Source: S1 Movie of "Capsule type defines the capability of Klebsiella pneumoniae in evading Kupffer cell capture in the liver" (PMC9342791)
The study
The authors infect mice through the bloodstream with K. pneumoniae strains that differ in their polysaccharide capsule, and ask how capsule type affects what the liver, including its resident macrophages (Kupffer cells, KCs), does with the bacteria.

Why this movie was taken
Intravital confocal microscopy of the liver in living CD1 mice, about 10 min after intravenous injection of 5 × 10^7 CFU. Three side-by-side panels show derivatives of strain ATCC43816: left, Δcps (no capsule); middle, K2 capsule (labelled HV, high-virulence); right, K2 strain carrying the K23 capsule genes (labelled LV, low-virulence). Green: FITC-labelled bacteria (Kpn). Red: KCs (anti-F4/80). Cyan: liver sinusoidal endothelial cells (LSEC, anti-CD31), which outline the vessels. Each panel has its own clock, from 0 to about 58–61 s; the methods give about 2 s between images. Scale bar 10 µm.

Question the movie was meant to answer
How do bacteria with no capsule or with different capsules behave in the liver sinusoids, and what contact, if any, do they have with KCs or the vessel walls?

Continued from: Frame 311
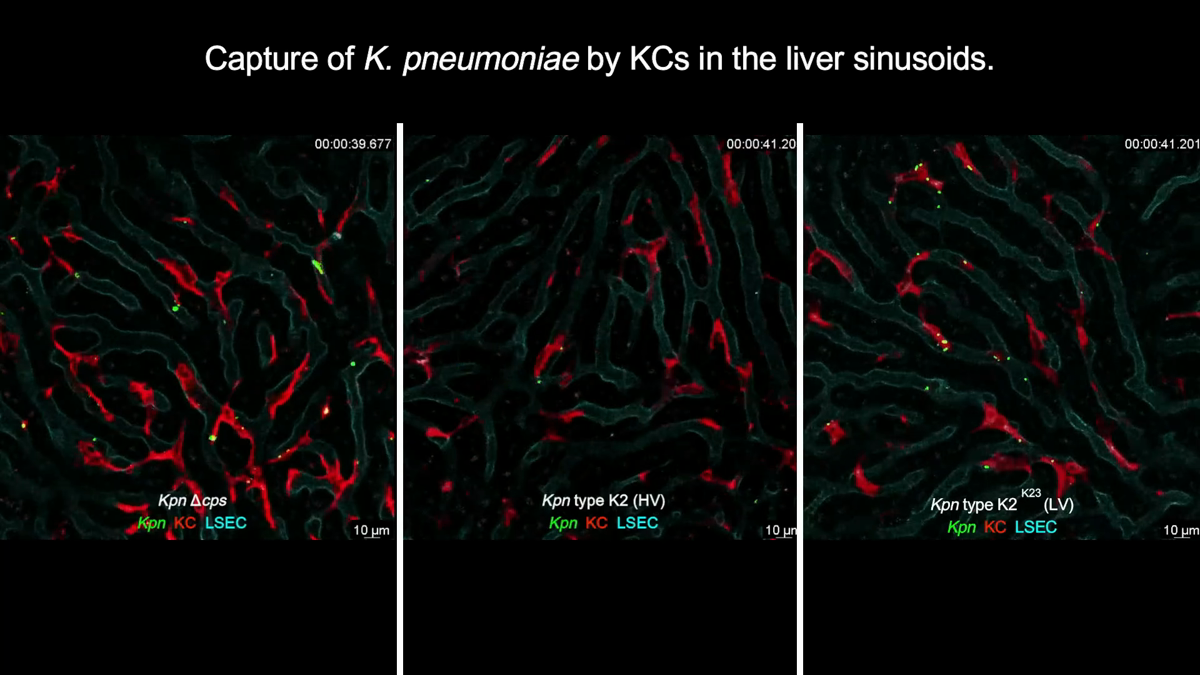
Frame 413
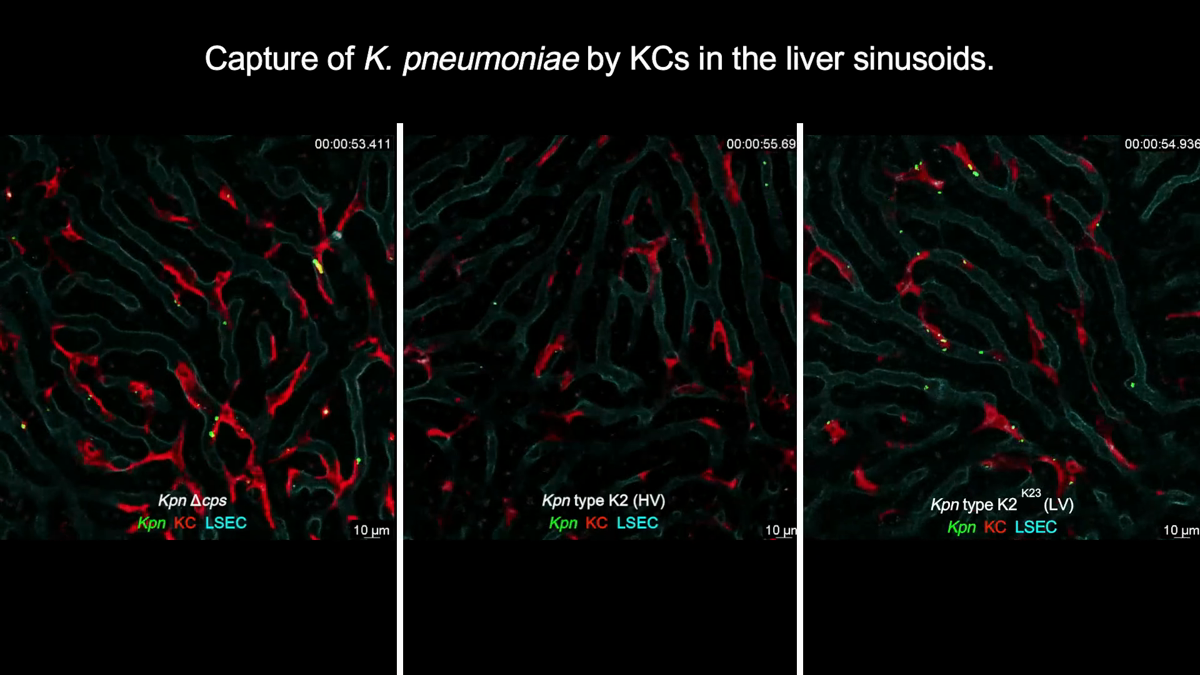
Kupffer cells in the Δcps liver have turned recent contacts into capture. The bacterium against a macrophage edge low in the field is still there about 14 s later, and a second is held just beside it from 48.8 s. Macrophages already carrying bacteria evidently still have binding capacity. The slow bacterium near the field edge can be followed to its capture: it creeps, pauses at a bend from about 40 to 42 s, then runs some 50 µm down the sinusoid and stops by 44.3 s against a Kupffer cell edge, where it stays for 9 s. The bright bacterium just beyond another Kupffer cell has gone. The large FITC-bright body remains attached.

In the K23 liver, the cluster and the bacterium tethered in a sinusoid persist. New bacteria lie in the lumen and beside a Kupffer cell, too recent to call captured.

K2 bacteria also pause. One stays beside a Kupffer cell from 47.3 to 51.9 s and then goes, as another did there earlier, while that cell's edge signal reappears at 49.6–51.1 s. Another stays in a sinusoid with no visible F4/80 from 45.8 to 53.4 s, creeping only about 4 µm, so slow flow or endothelium can delay K2 without a macrophage. Lasting attachment still does not show engulfment or killing.

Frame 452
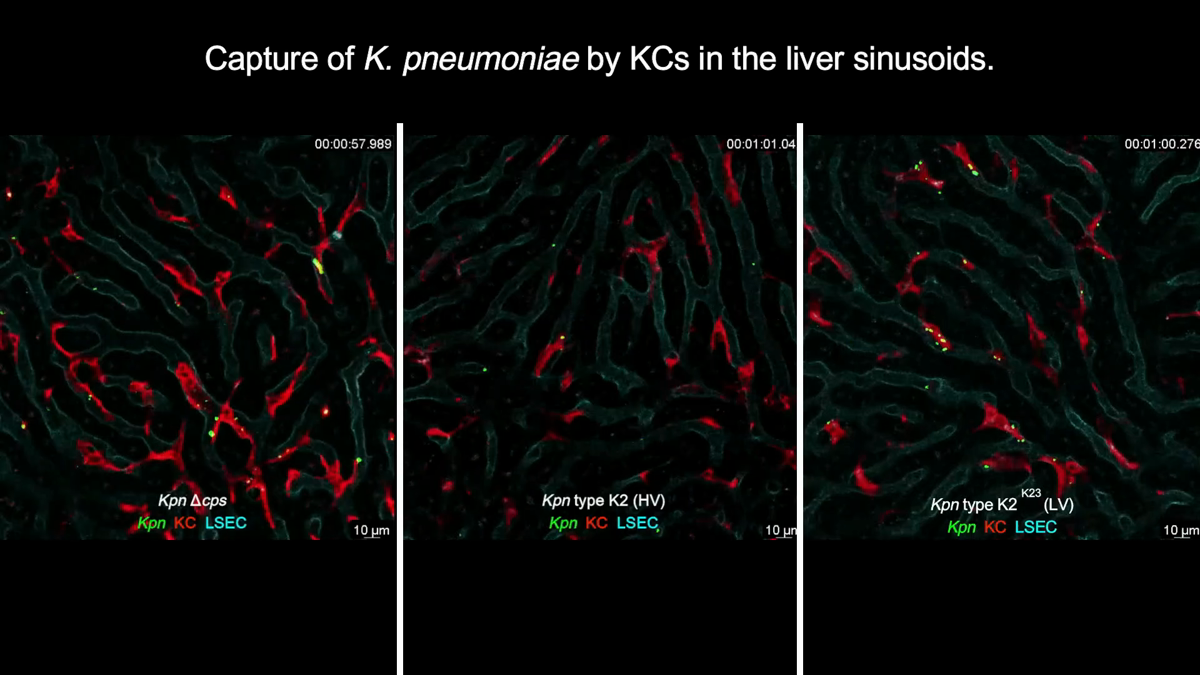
Kupffer cells end the minute holding Δcps and K23 bacteria against flow, while K2 bacteria still mostly pass. In the Δcps liver, the pair at a macrophage edge stays bound, now about 18 s for the first; the bacterium caught after rolling has been held for about 14 s, and the large FITC-bright body remains attached. The signal at the end of a thin Kupffer cell process brightens at 54.9 s and fades by 56.5 s with the process itself, as it has repeatedly since 18.3 s, so that bacterium is probably still bound.

In the K23 liver, the cluster holds and the bacterium tethered in a sinusoid has kept its place for about 36 s. Faint F4/80 signal lies beside it, so it is probably also held by a macrophage process. The free lumen bacteria have moved on, the one beside a Kupffer cell has stayed, and new signals overlap other F4/80-positive stretches.

Most K2 bacteria occupy new positions, one over a Kupffer cell, too late to test for retention. One lies within a few micrometres of where it was at 56.5 s, in the sinusoid where a K2 bacterium lingered before, away from visible F4/80. K23 capsule thus appears to permit macrophage binding that K2 impedes, probably by failing to hide, or by presenting, recognised ligands. The receptor, engulfment and killing remain untested here.

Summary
Kupffer cells line and partly span the liver sinusoids, where they bind bacteria carried past by slow blood flow. At 0 s these macrophages carry almost no clear FITC-labelled bacteria, apart from a few fixed specks of uncertain nature in the Δcps liver. From about 2–5 s, K2 bacteria appear at changing positions in sinusoids. From about 5 s, K23 bacteria start to arrest on Kupffer cells; by 13.7 s one macrophage holds a small cluster, and by 60 s many carry bacteria. Δcps bacteria also arrest on Kupffer cells from about 6 s, several staying to the end, one of them for 48 s; one rolls along a sinusoid, pauses and is then caught at a Kupffer cell edge at 44.3 s. K2 bacteria touch Kupffer cells but mostly disappear within seconds. F4/80 in the Δcps liver brightens and dims roughly every 4 s while the cells keep their places, and many bound bacteria fade and return with it. This supports rhythmic tissue motion, probably breathing sampled at 0.76 s, over remodelling or repeated release.

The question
The movie answers this largely. A FITC signal is still in the same place 3–5 s later in about 81% of sightings for K23 and 73% for Δcps, but only 7% for K2. K23 signals on several Kupffer cells present at 24.4 s remain at 32.8 and 60.3 s, with more added. Δcps bacteria also bind Kupffer cells durably, although fewer are bound at any moment than in the K23 liver. K2 escape is not complete: a signal, probably a bacterium, recurs at one Kupffer cell edge from about 8 to 51 s, two bacteria each stay beside that cell for about 4.6 s before leaving, and another stays nearly 8 s in a sinusoid without visible F4/80. Lasting contact with a vessel wall is unproven. With one field per strain, unequal arrival and moving focus, capture rates cannot be compared, and engulfment and killing are not shown.

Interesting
First, Kupffer cells start nearly empty and then load within a minute, although imaging is described as about 10 min after injection. Clock zero may be close to bacterial arrival, or bacteria may have reached these fields late. The loading is clear, the cause uncertain. Imaging continuously from before injection, with timed blood counts, would test it.

Second, a K23 bacterium stays in a sinusoid away from any bright Kupffer cell from 24.4 s to the end. A faint F4/80 patch lay there before it arrived, so a thin or out-of-focus macrophage process probably holds it; endothelium is less likely but not excluded. In the companion movie of a Kupffer cell-depleted liver, K23 bacteria mostly turn over. Three-dimensional imaging would settle what holds this one.

Third, a large FITC-bright body, about 11 by 4 µm, moves along a Δcps Kupffer cell from 6.1 s, arrests by 7.6 s and persists. Unencapsulated bacteria may clump, or a platelet aggregate or leukocyte may carry them. The arrest is certain, the identity a guess. Platelet and neutrophil labels, plus microscopy of the inoculum, would test it.

